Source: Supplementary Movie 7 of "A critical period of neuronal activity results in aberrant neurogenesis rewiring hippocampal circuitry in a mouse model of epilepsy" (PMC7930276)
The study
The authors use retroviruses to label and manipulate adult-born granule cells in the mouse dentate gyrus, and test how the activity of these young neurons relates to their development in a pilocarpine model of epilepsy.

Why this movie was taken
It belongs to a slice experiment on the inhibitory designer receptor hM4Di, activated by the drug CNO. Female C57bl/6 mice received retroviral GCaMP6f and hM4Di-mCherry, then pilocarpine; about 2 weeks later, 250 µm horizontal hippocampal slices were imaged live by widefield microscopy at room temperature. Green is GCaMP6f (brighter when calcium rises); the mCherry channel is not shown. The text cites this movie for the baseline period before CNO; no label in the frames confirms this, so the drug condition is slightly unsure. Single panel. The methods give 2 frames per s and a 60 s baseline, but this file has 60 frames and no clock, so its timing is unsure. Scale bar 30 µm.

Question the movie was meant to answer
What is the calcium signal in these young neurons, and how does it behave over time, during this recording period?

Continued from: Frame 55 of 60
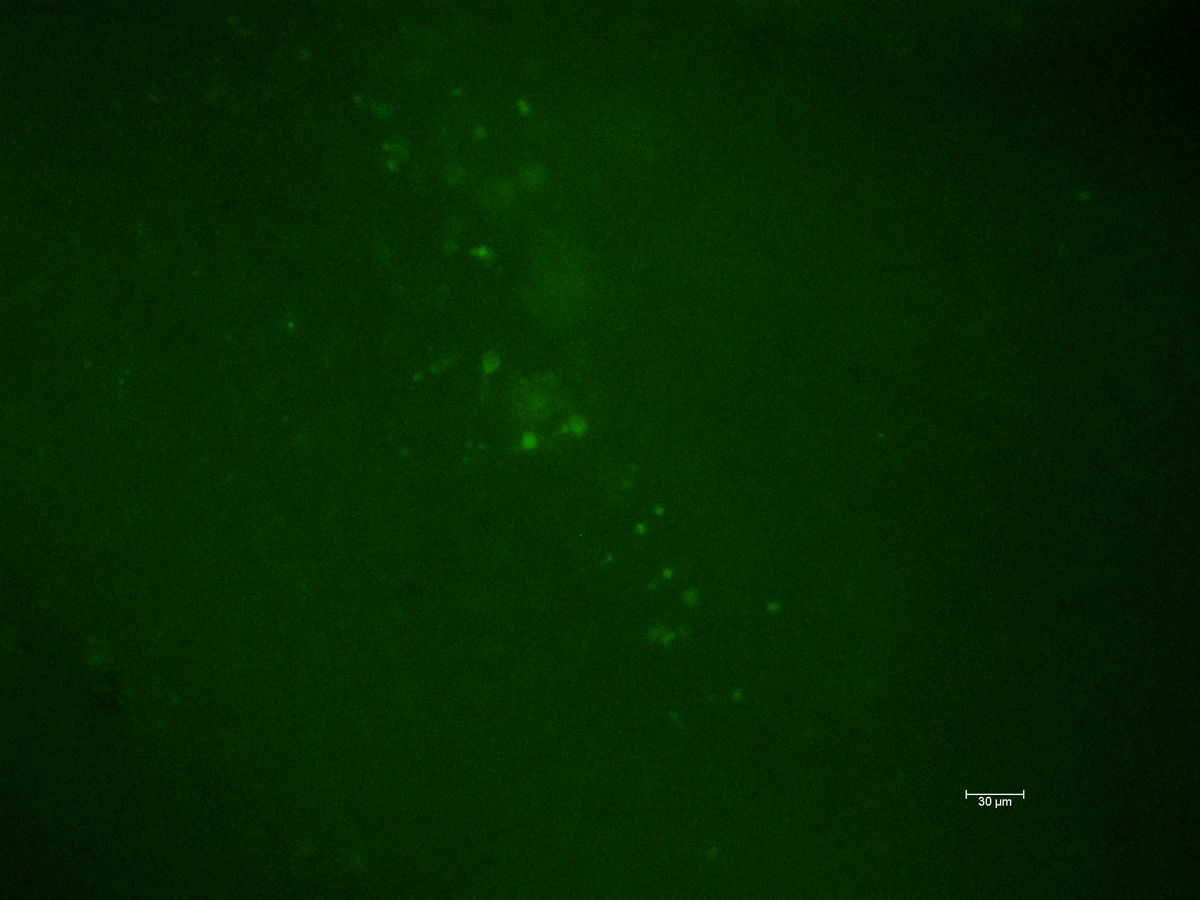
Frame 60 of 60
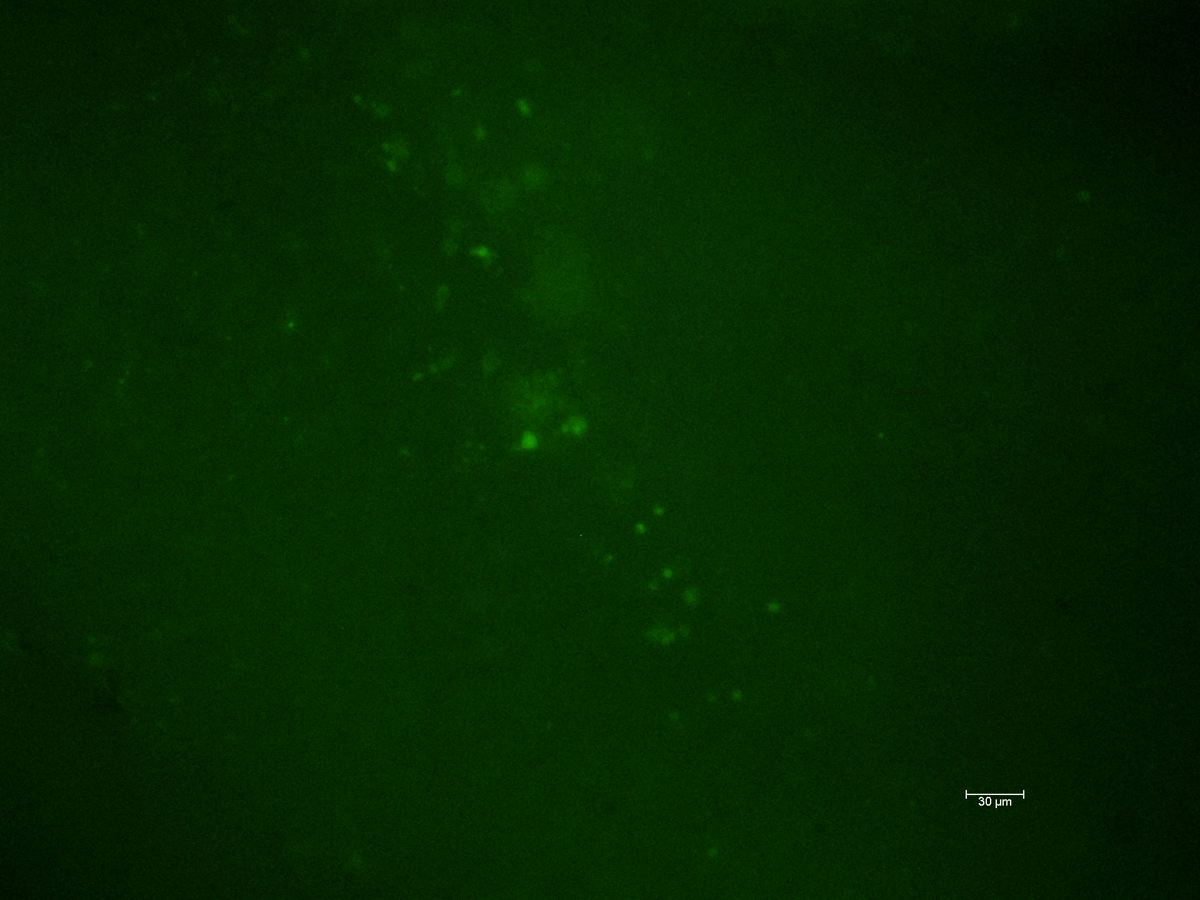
The elongated granule cell fires its largest calcium transient. Its tapering body is barely visible through frame 58, bright at frame 59 and mostly faded by frame 60. The rise is about twice that at frames 14 and 33, so this cell's calcium load varies from event to event, perhaps with the number of spikes. It loses most of its signal within one frame, somewhat faster than the main cell, which could reflect a smaller load, stronger buffering or faster extrusion.

The repeatedly active neuron is meanwhile recovering from its fifth transient: its process is lost by frame 56–57 and its soma settles to a faint outline. The elongated cell rises five frames after that onset, whereas its earlier clear transients came two frames before one, so no fixed order links the two cells. They probably receive separate inputs, though an occasional link cannot be excluded.

Overall, activity in this probable baseline is sparse, irregular and unequal between cells: two cells give distinct transients, the brightest soma flickers at a high level, and most other labelled bodies are steady. With so few events, CNO's effect would need comparison over longer recordings and many cells.

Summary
Newborn granule cells, about two weeks old and sparsely tagged by retrovirus, lie along a band that is probably the subgranular zone. When such a neuron depolarizes enough, calcium probably enters through voltage-gated channels and GCaMP6f brightens. Pumps, exchangers and buffers then bring it back down.

One single-process neuron dominates. It is already high at frames 1–2, then starts new transients at frames 16, 30, 35 and 54, peaking within a frame. Soma and process light together, the process is lost first, and the soma returns within about five or six frames to a faint outline, as at frames 15, 47 and 60. Onset gaps of 14, 5 and 19 frames make its timing irregular. A second, elongated neuron gives clear brief transients at frames 14, 33 and 59, the last about twice as large, and weak rises at 7, 29 and 41. The brightest soma flickers from frame to frame together with its short process. The other labelled bodies show no clear transients, and no shared discharge appears. Real-time intervals remain unsure because the file has no clock.

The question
The calcium signal is sparse, transient and cell-specific. One neuron repeatedly rises and recovers (frames 1–7, 15–23, 29–41, 53–60), a second does so more briefly (13–15, 32–35, 58–60), a third body wavers around a high level, and the rest stay roughly level. Recovery to the faint resting outline shows that the repeated events are separate and that the cells remain responsive.

The movie answers the question partly. It clearly shows spontaneous transients, but gives too few events and active cells for a reliable rate, and does not reveal spike number or trigger. It probably shows the baseline, so it cannot test hM4Di. Without a control slice, it cannot show that pilocarpine altered this activity.

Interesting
1. The main neuron pairs two transients closely (frames 30–36), then pauses, with 19 frames between onsets. Clustered synaptic input or intrinsic bursting followed by a potassium-current pause could explain this. The timing is fairly certain, the cause unknown. Cell-attached recording with GABA and glutamate receptor blockers, then blockers of calcium-activated potassium channels, would separate them.

2. The brightest soma lacks large isolated transients but is not static. It varies between about 0.8 and 1.1 of its mean, as in the dips at frames 18, 26 and 55, with its process following, while a similarly bright neighbour varies by only a few per cent. Frequent firing on raised resting calcium is a plausible guess. I am fairly sure the flicker belongs to this cell, but not of its cause. It shows no matching rise at the main neuron's peaks, so coupling is not supported. Faster imaging with cell-attached recording would test this. The steady bright bodies could still be overexpressing, dying or autofluorescent; brief high potassium, a viability dye and the mCherry channel would help.

3. The elongated cell's transients at frames 14 and 33 each came two frames before an onset in the main neuron, but none preceded the onset at 54, and the one at 59 came five frames after it. A shared but unreliable input is possible, though chance is as likely. Longer recordings and paired patch-clamp would decide.

